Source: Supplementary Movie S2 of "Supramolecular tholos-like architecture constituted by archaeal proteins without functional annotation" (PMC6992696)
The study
The authors examine two proteins from the archaeon Pyrococcus furiosus, PbaA (a homolog of proteasome-assembling chaperones) and PF0014 (no functional annotation), which bind each other. They use high-speed atomic force microscopy (HS-AFM), native mass spectrometry, electron microscopy and solution scattering to study their structure.

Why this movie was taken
It shows PbaA alone, without PF0014, for comparison with separate movies of PF0014 alone and of the mixed complex. The protein is recombinant, made in bacteria, and purified; no cells are filmed. It lies on mica treated with 0.1% APTES and is scanned at room temperature in tapping mode by a laboratory-built HS-AFM with a short cantilever. There is no fluorescent marker: by the usual AFM convention, the black-to-orange-to-pale scale is height, brighter being higher. Single panel. The printed clock runs from 0 s to 10 s; with about 101 distinct frames, that is roughly 0.1 s per frame (inferred). Scale bar 10 nm, printed on the first frame.

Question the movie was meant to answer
What do PbaA particles look like on the surface when imaged alone, and do their shape or position change over time?

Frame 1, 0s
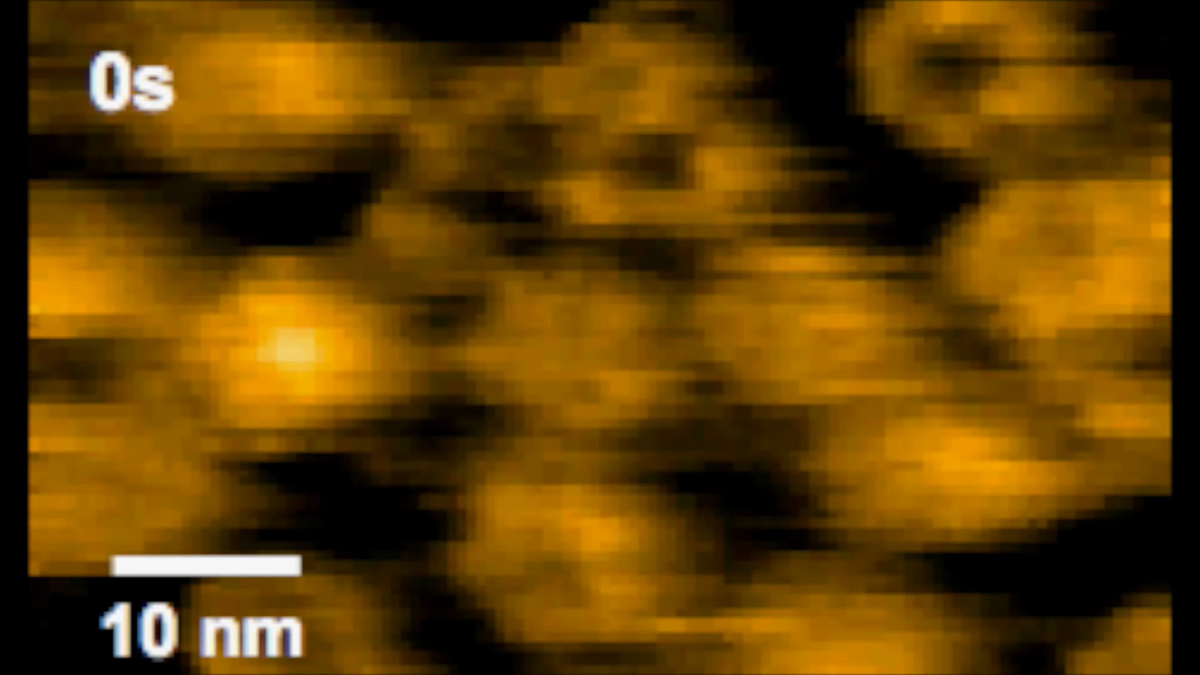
The system is purified PbaA, a protein from a hyperthermophilic archaeon, adsorbed on a positively charged silane surface. In earlier crystallographic work, PbaA subunits formed a homopentameric ring with their C-terminal segments packed against the core. It resembles eukaryotic chaperones that help assemble proteasomes, yet archaeal proteasome subunits can assemble unaided, so its role is unclear. Filming it without its partner PF0014 gives the baseline for the mixed complex, and asks whether the particles keep their shape and position.

At the start, PbaA crowds the surface as separate or touching particles, mostly about 10–13 nm across, a width the tip probably inflates. Two particles toward the upper edge enclose a low centre, as expected for a ring lying flat with its pore facing the tip. Most others are rounded with faint or no central dips; they may be the same ring tilted, or with a pore too narrow for the tip to enter. One particle, left of centre, stands clearly taller with a single peak; it could be a tilted or edge-on ring, stacked protein, or an aggregate. Subunits cannot be counted here. Some ragged edges run along the scan lines, perhaps from protein shifting during the scan, but one frame cannot establish motion.

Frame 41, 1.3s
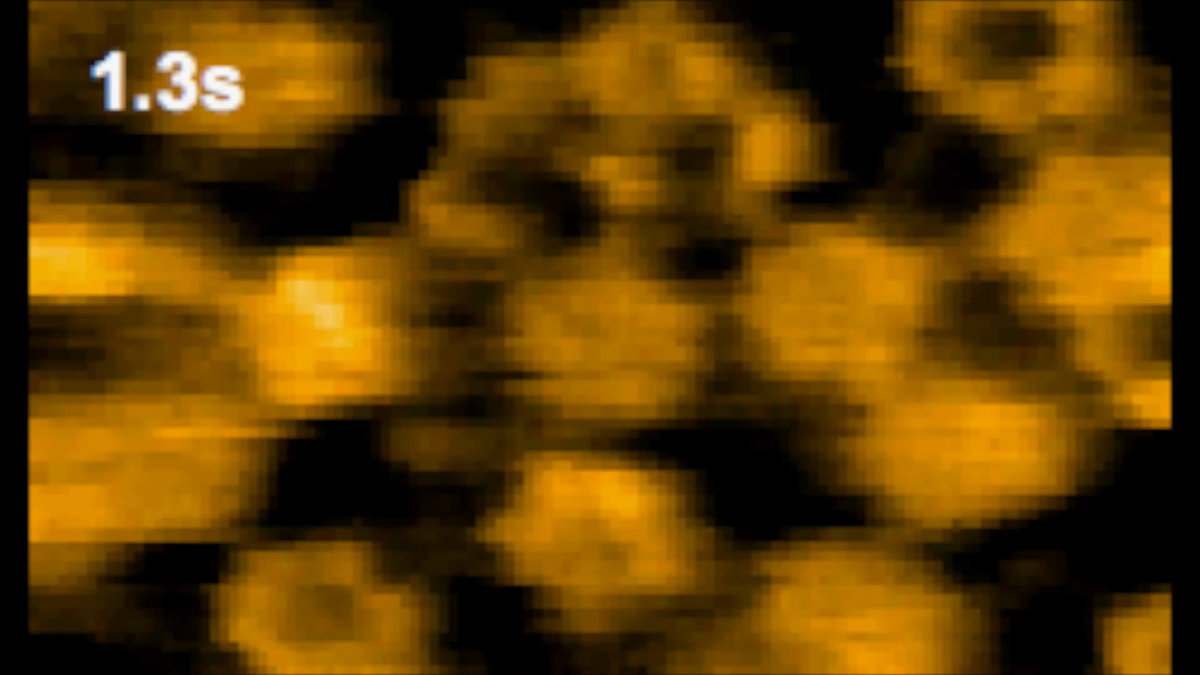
PbaA particles mostly hold their shape and neighbours over this 1.3 s, so the assemblies look stable and firmly held by the charged surface. Nearly all shift together by only 1–2 nm, which is probably stage drift rather than protein diffusion. The ring at the upper right keeps its pore throughout. A particle near the lower left, cut off at first, shows a rim around a low centre that persists, as expected for a ring lying flat. The central particle stays round with no lasting pore, so its orientation or a closed-looking face remains unresolved.

The exception is the crowded cluster at the upper middle. Its low centre did not last: raised spots and several gaps now rearrange there, so my earlier reading of it as a second flat ring looks doubtful. It is probably loosely held, overlapping or incomplete protein. To its lower right, two particles that appeared to touch are now more clearly separated, through slight movement or cleaner tip tracking. The tall particle stays tall.

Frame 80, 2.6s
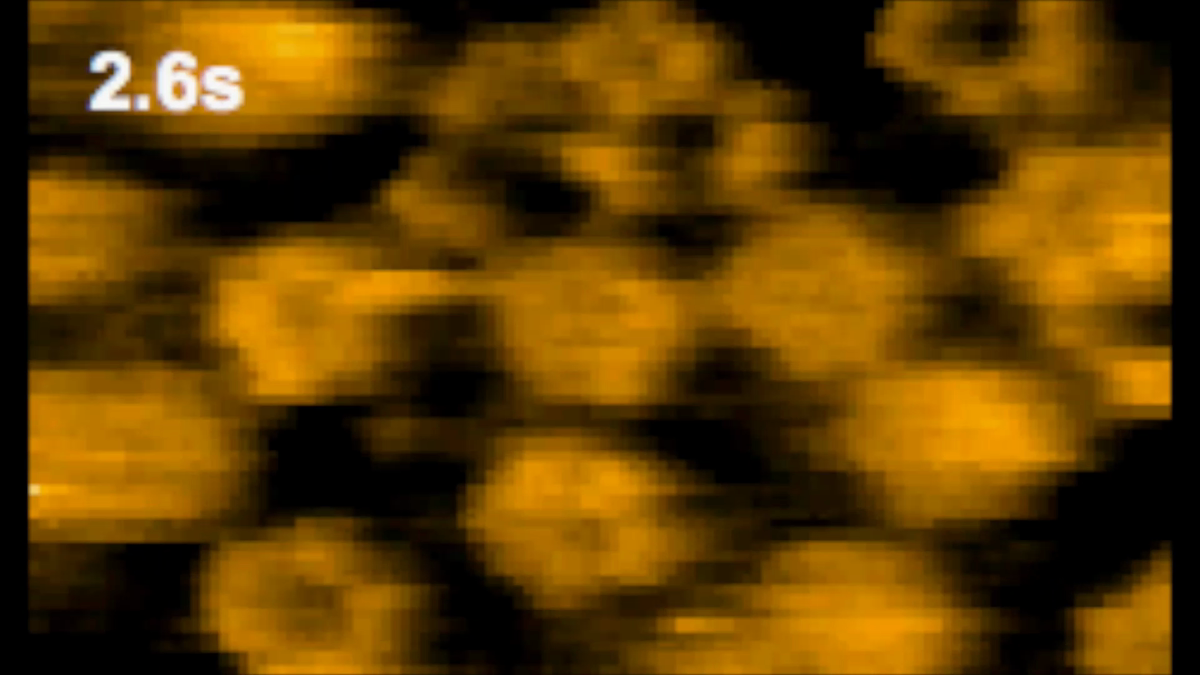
The tall particle left of centre changes state: its diagonal ridge persists until 2.1 s but is gone by 2.3 s, leaving PbaA at about its neighbours' height, with a faint central dip by 2.6 s. The footprint stays nearly the same, so the ridge was probably extra protein, or a loose part of the assembly, resting on a ring-like particle. A tilted ring settling flat is the alternative, and the tapping tip may have triggered either. A thin raised streak now runs from this particle toward the central one, as expected if displaced material remains mobile and smears along the scan line, but its identity is unknown.

Elsewhere, PbaA assemblies keep their arrangement apart from a small shared drift, and the upper-right ring keeps its pore. The upper-middle cluster switches back and forth between a partly closed rim and separate spots with gaps, which supports loosely held protein rather than progressive disassembly.

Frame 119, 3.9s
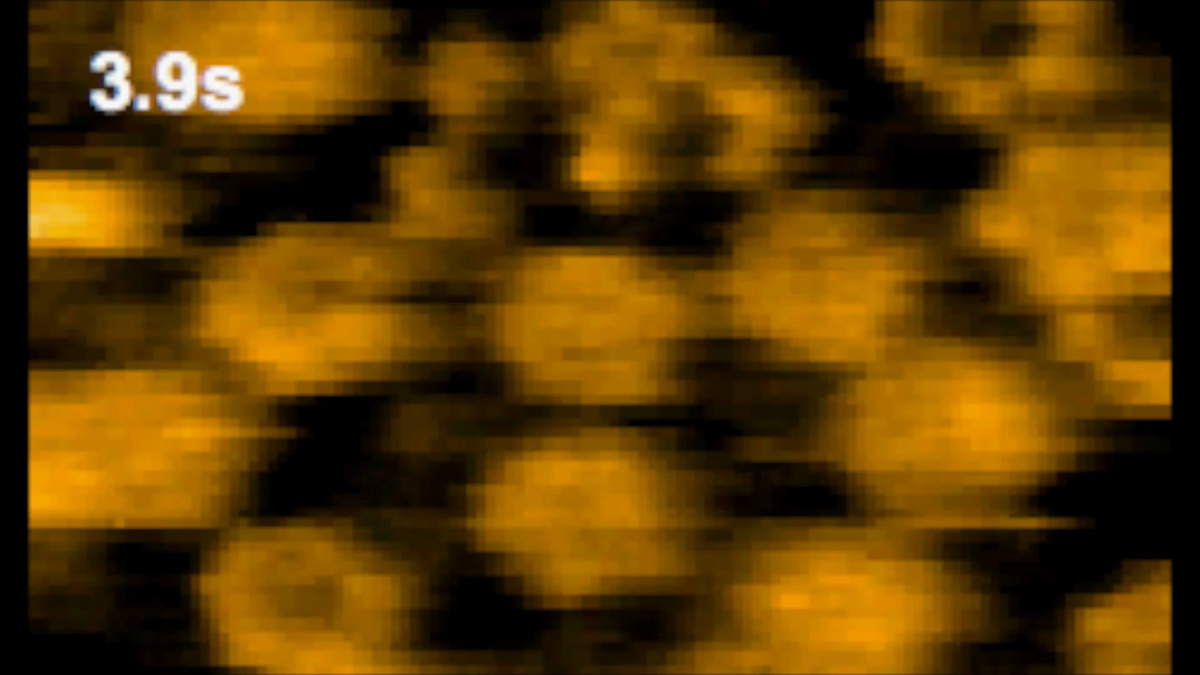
PbaA at the left edge switches the opposite way to the earlier collapse of the tall particle. A broad particle of ordinary height is crossed by a raised streak at 2.7 s, thins at 2.8 s, breaks into scan-line streaks from 2.9 to 3.1 s, and from 3.2 s is a narrower, much taller feature that persists. A flat ring tipping onto its edge would give this smaller, higher profile, while the streaks suggest protein moving during the scan. Because the image border cuts it off, the original particle could instead have left and been replaced by a taller one or an aggregate; tip force could have helped either way.

The formerly tall particle left of centre remains low, with a fluctuating rim and only a faint dip, so its loss of height was lasting. Raised streaks nevertheless return on its rim at 3.3–3.4 and 3.8 s, some again pointing toward the central particle, so a little loose protein probably still moves there under the tip. The upper-middle cluster still rearranges, now forming a small loop beside separate spots. Other PbaA particles stay put, and the upper-right and lower-left rings keep their low centres, so mobility is local rather than general disassembly.

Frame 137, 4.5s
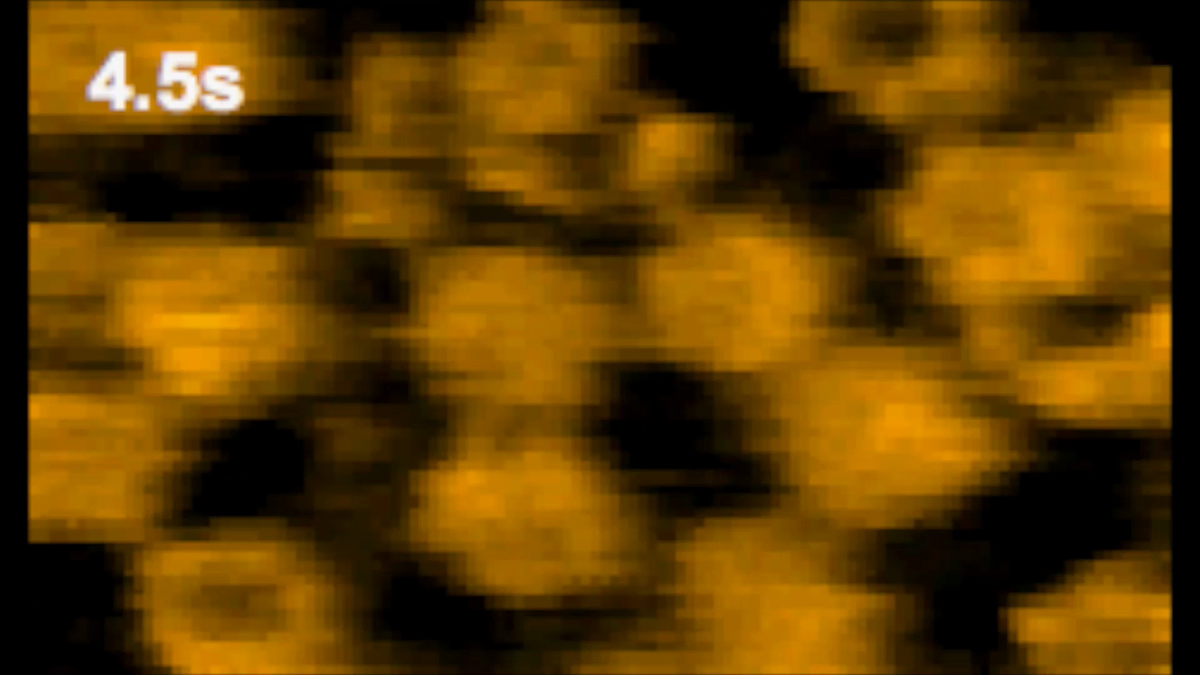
The tall PbaA feature at the left edge proves short-lived, so the upright state suggested earlier was not stable. It is tallest at 4.1 s, missing at 4.2 s, and back but lower at 4.3 s. These changes happen while the field hardly moves, so they belong to the protein or its contact with the tip: probably a weakly held particle rocking, or detaching and rebinding. By 4.5 s no tall feature is left, but by then the field has carried its site to the image border, so its final state is hidden and a ring settling flat cannot be confirmed.

Nearly all particles shift together by about 4 nm toward the left edge between 4.3 and 4.5 s. Such a common jump means that the stage or scan window moved, not that PbaA diffused. The arrangement survives, and the upper-right and lower-left rings keep their pores. The formerly tall particle beside the edge briefly shows a rim around a low centre at 4.0 s, supporting a ring beneath the lost ridge. The upper-middle cluster still alternates between loop and separate spots.

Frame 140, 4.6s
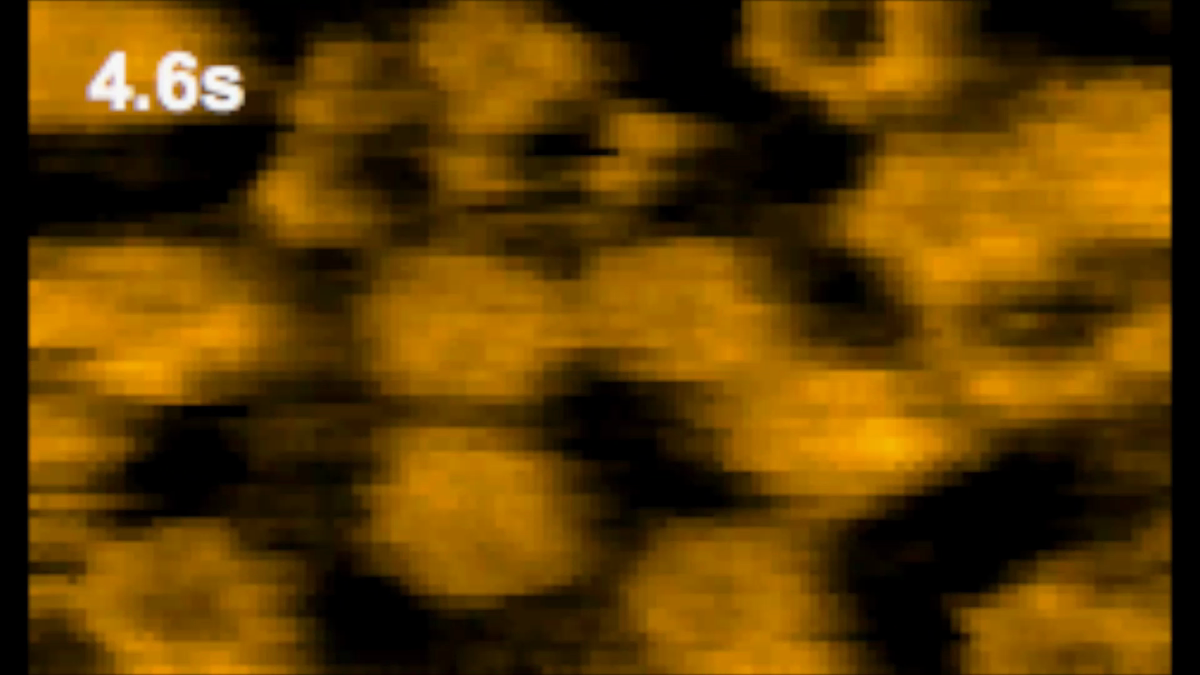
PbaA assemblies again keep their arrangement while nearly all shift together by about another 2.6 nm toward the left edge, so the movement of the stage or scan window continues. The protein itself has not begun to diffuse. Several neighbours now seem to merge, including the central pair and the two at the right edge, but movement during the scan can distort such gaps, so this is not evidence of association.

The upper-right ring shows its pore more sharply, while the lower-left ring's low centre becomes faint and the particle at the lower middle gains a weak dip. A single scan cannot show that pores opened or closed: slight tilt or poorer tip entry would do the same. It does suggest that some dome-like particles are rings whose pores are poorly resolved.

At the left edge, the broad, ordinary-height PbaA just below the formerly tall particle breaks into streaks. It had been steady in preceding scans and only about 3 nm of it is still in view, so poor tracking at the border explains this as well as loose protein does. The upper-middle cluster shows deeper gaps between its spots, continuing its loose rearrangement.

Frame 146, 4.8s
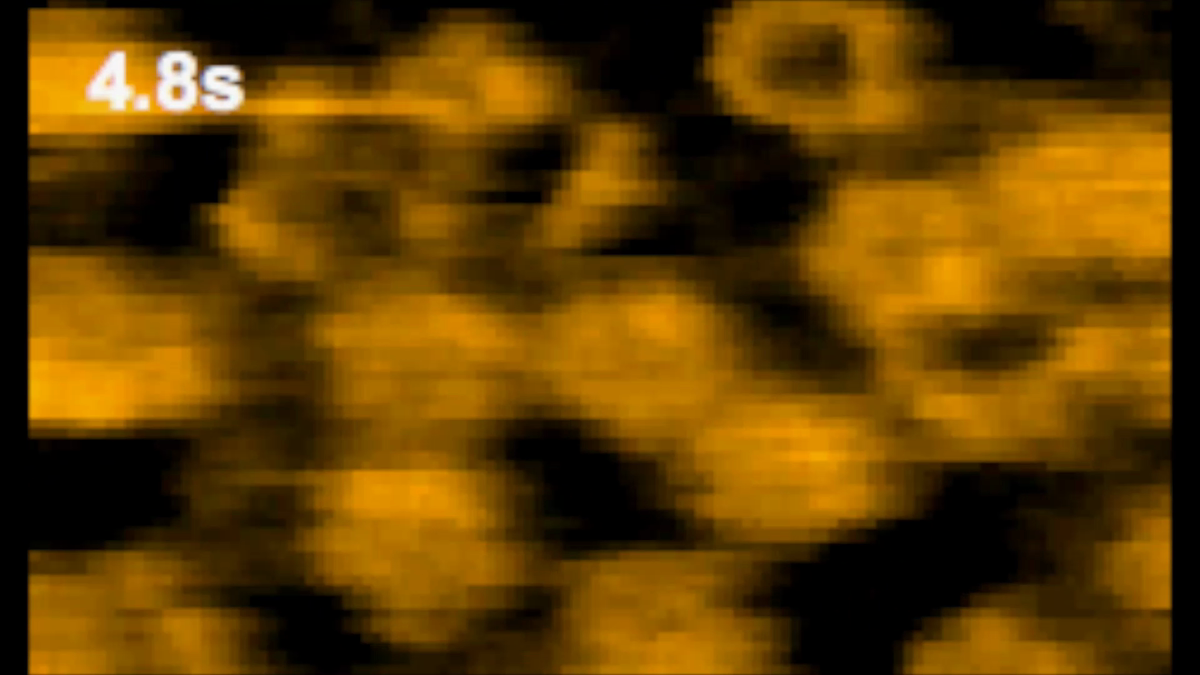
PbaA assemblies stay intact while the whole field keeps moving, about 2 nm toward the left edge by 4.7 s and then about 1.5 nm downward by 4.8 s. This abrupt right-angle turn suggests that the scan window is being stepped, probably by the operator, rather than the stage drifting, so it says nothing about PbaA mobility. It brings the whole upper-right ring into view: a closed, fairly even rim around a central pore, the clearest support so far for a flat-lying ring, though its subunits are still not resolved. The central pair is easier to tell apart again, which supports reading their merging as a scan effect rather than binding. The lower-right particle shows a low centre at 4.7 s before the movement cuts it off, adding to the evidence that some dome-like particles are rings.

The formerly tall particle, now reaching the left edge, is briefly higher on one side at 4.7 s, perhaps from tilt or loose protein. The streaky PbaA below it is gone by 4.7 s, probably carried out of view. The upper-middle cluster regains a partial loop beside a separate, elongated piece, still without progressive loss.

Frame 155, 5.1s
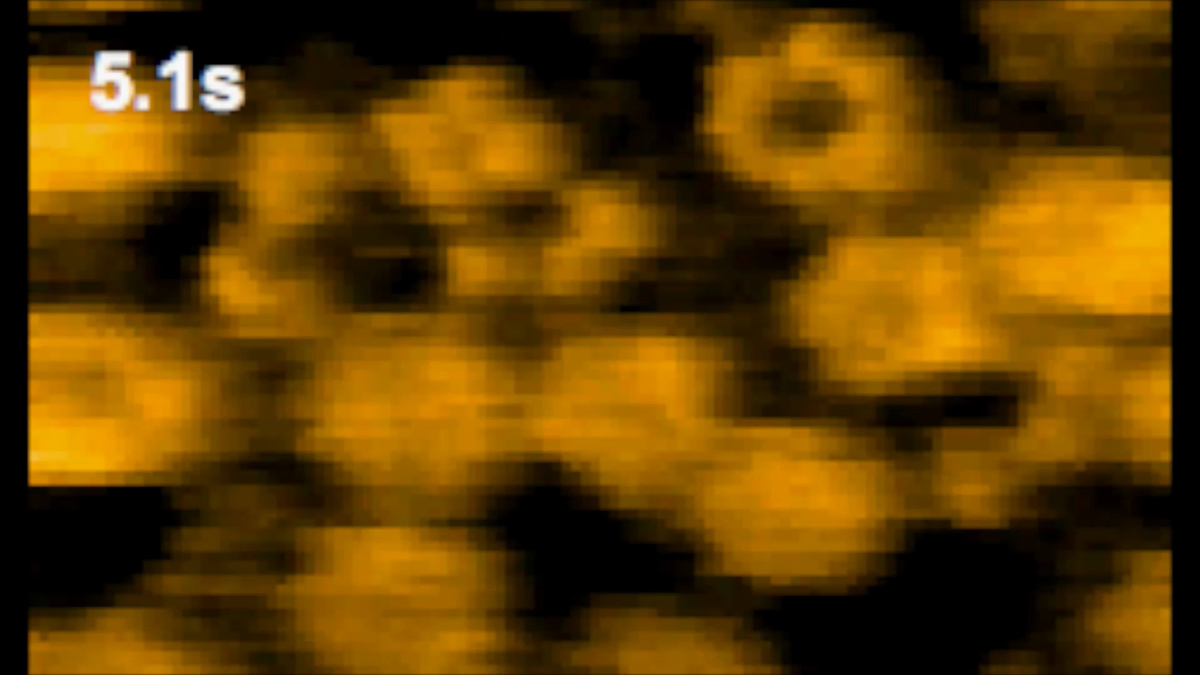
PbaA's closed assemblies hold together while the shared drift carries them downward by roughly another 3 nm. The upper-right ring keeps its round rim and pore in every scan. The formerly tall particle at the left edge has a weak central dip again at 5.1 s, and the dome-like particle beside it shows one briefly at 5.0 s. Such intermittent dips fit rings whose pores the tip only sometimes resolves, rather than pores opening and closing.

The upper-middle cluster behaves differently: its larger gap deepens from 4.9 s, and by 5.1 s separate lumps surround two gaps. These may be partial assemblies or loosely held subunits, but their number and identity remain uncertain. A second loose site appears at the right, where material that enclosed a low centre at 4.8 s becomes separate spots beside an open slit by 5.1 s. That enclosure was therefore probably a gap between neighbours or an incomplete assembly, not a stable ring. A bright streak near it at 5.0 s does not persist, so it could be mobile protein or a tip-tracking error.

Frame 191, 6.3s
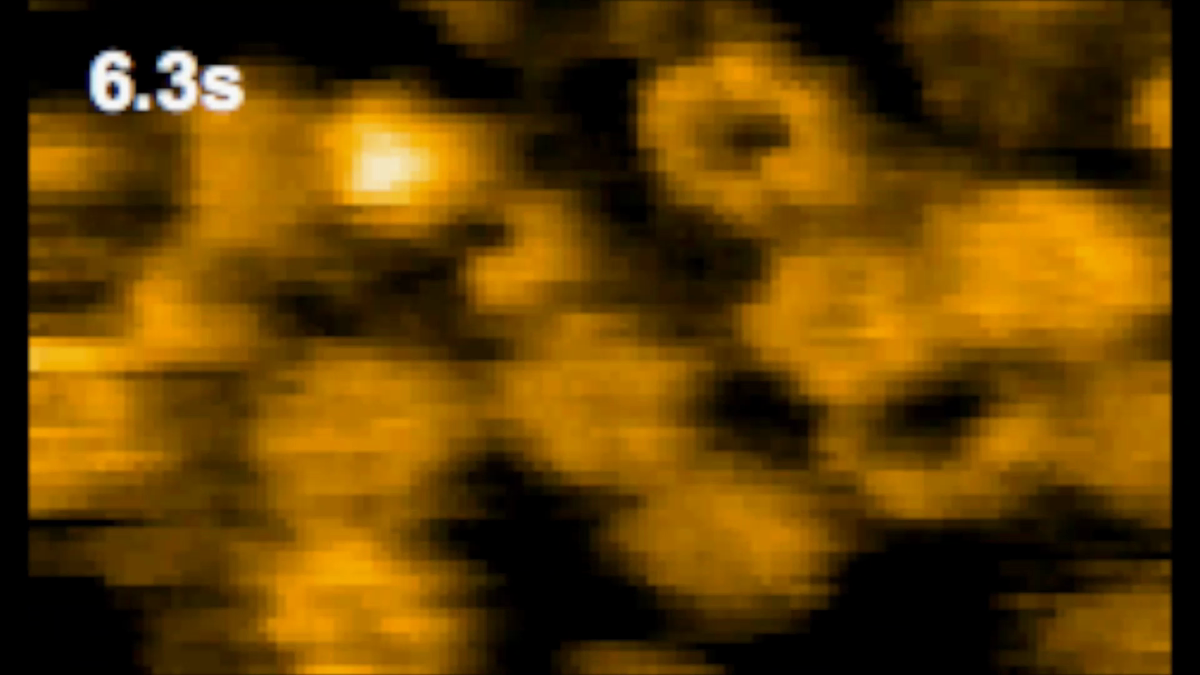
PbaA in the loose upper-middle cluster rearranges into a taller, longer-lasting state. At 5.3 s it still forms a small loop beside separate spots. At 5.5–5.7 s raised streaks run along it, reaching the particle at the left edge at 5.7 s, and from 5.8 s a compact peak, the tallest feature in view, stays through 6.3 s. Material to its left also fills in as the loop disappears. Probably mobile protein has lodged on the cluster, or a loosely held piece has tipped upright, perhaps pushed by the tip. The left-edge particle fades meanwhile and might have supplied material, but a shared leftward shift of about 3 nm also carries it out of view.

At the right-hand loose site, separate spots become a curved rim below a low centre from 5.6 s, apart from a slit-like scan at 5.8 s. An incomplete or tilted ring now seems more plausible than I suggested, though neighbours could still enclose the gap.

The upper-right ring persists; its smaller, off-centre pore at 6.3 s is a single-scan change. Most other assemblies keep their arrangement.

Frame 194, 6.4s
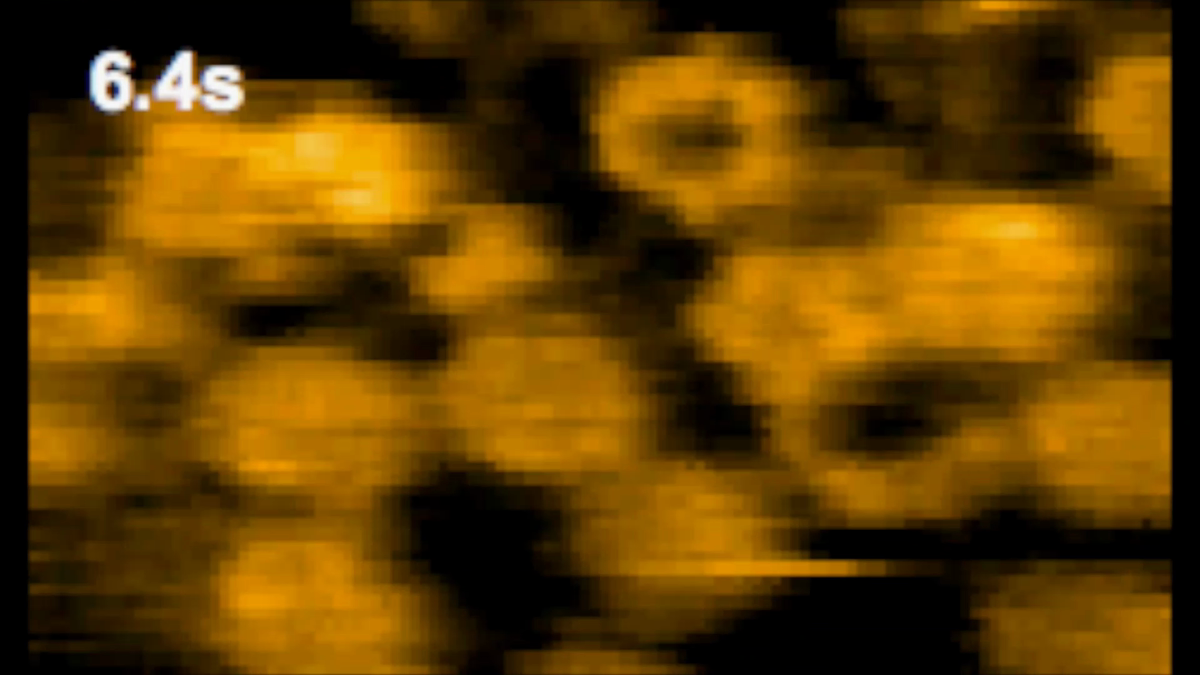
PbaA's loose upper-middle cluster loses its sharp peak within one scan, after about 0.6 s in the taller state. The single summit is replaced by a lower, broader mass with two small high spots, and the protein to its left rises to merge with it. Probably the piece lodged or tipped up on the cluster has slumped or slid sideways, perhaps pushed by the tip. One scan cannot say whether this will last.

The flat upper-right ring again shows a central pore inside a full rim, so the off-centre pore at 6.3 s was a tip or scan effect rather than a change in the assembly. At the right-hand loose site, the curved rim still bounds its low centre, again fitting an incomplete or tilted ring. A thin streak runs from the lower-middle particle, either briefly mobile protein or a tracking error. Most other PbaA particles keep their arrangement while sharing about 3 nm of leftward movement.

